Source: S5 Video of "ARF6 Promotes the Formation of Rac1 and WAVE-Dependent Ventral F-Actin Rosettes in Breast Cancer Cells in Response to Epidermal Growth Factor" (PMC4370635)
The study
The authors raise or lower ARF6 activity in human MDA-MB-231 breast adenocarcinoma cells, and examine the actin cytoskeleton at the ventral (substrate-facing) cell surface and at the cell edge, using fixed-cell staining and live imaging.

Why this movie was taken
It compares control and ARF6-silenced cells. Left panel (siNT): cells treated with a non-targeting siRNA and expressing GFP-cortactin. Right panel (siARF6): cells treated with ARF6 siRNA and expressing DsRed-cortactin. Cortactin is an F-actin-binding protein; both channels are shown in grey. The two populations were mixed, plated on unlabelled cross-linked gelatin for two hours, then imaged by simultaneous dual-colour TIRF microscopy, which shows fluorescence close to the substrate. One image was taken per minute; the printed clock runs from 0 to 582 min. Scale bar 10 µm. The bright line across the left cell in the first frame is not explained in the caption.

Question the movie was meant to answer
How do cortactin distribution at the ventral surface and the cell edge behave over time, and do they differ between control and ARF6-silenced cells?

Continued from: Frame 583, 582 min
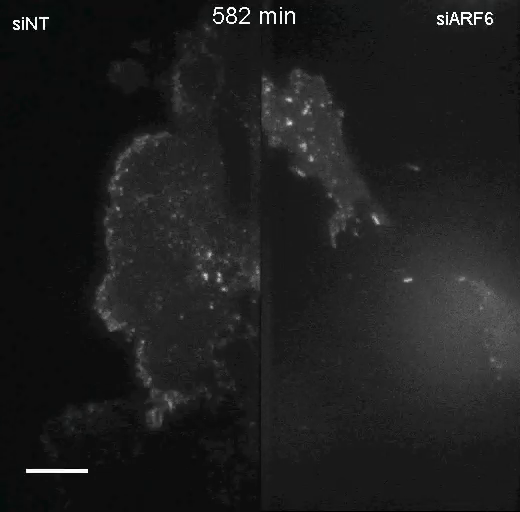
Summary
These breast cancer cells migrate over gelatin by assembling branched actin, reported by cortactin, both at the protruding edge and on the ventral surface; retraction, probably actomyosin-driven, then withdraws the rear. The bright line at 0 min was most likely a contact within a control pair, perhaps daughter cells, which spread and parted by 74 min. Control cells then repolarised repeatedly: a rounded lobe with a cortactin rim and a fine ventral field (240 min) became a new front, a burst of fine ventral cortactin spread to the edge before another front advanced (317–330 min), and by 362 min a broad, rimmed front led a tail crossing nearly stationary bright puncta. Two control cells advanced side by side around 445–488 min, separated by 511 min, and renewed their protrusions until 582 min.

The ARF6-silenced cell also protruded: a slow, long-lived front with crowded puncta (132–290 min), then an arm that widened and collapsed (340–467 min), and finally a punctate head (519–582 min) while its body withdrew from the gelatin.

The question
The movie answers partly. In both conditions, edge cortactin is remodelled within minutes, while ventral cortactin combines short-lived fine puncta with brighter ones that can hold position for 10–20 minutes. Control cells more often form broad, continuous rims with fine fields behind them (240, 362 min), and the fastest stretches of their edge typically advance about 0.5 µm per minute. The equivalent stretches of the ARF6-silenced cell typically advance about 0.26 µm per minute, and its main front crept forward near 0.15 µm per minute (74–132 min), although its narrow arm (323–340 min) and head tip (521–526 min) matched or exceeded control speeds. It more often has short, patchy or spiky edges and, for long periods, faint scattered ventral puncta (362 min). It nevertheless forms rims (fan, 362 min) and crowded or bright puncta (240, 582 min). ARF6 loss therefore probably slows broad protrusion and changes organisation more than it abolishes either pool. One silenced cell, different cortactin fluorophores, changing display brightness and unknown knockdown efficiency prevent a firm conclusion.

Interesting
1. Fine cortactin fields appear, spread and disperse within minutes in control cells, one reaching the edge as a rim (317–325 min) and one opening into an arc (374–392 min). Dense interior cortactin covered about 4–5% of the control interior against 1% after silencing, where it mostly stayed near the front, though fluorophores differ. In other mammalian cells Arp2/3-dependent actin waves travel along the ventral membrane (PMC3206032), and Rac-driven ruffling needs ARF6 activity (PMC1939998). The fields could be such waves, with ARF6 supporting the Rac signal, rather than immature invadopodia. Moderate confidence in the dynamics, low in the mechanism. Test: image cortactin with WAVE and a Rac sensor, inhibit Rac, and quantify many cells, including ARF6 rescue.

2. Some bright puncta stay put while the cell moves past or a fine field sweeps around them (317–325 min), even after ARF6 silencing (582 min). They could be gelatin-anchored invadopodia. Moderate confidence; degradation was not visible. Test: label gelatin, TKS5, MT1-MMP and endosomes, and track puncta.

3. The silenced cell's body leaves the TIRF field while its head stays attached and short cortactin bars remain (582 min). A diffuse glow moves with the retreating body, so it could be lifting off, rounding for mitosis, or separating from the head. Low confidence. Test: add membrane, adhesion and DNA markers with confocal depth imaging.

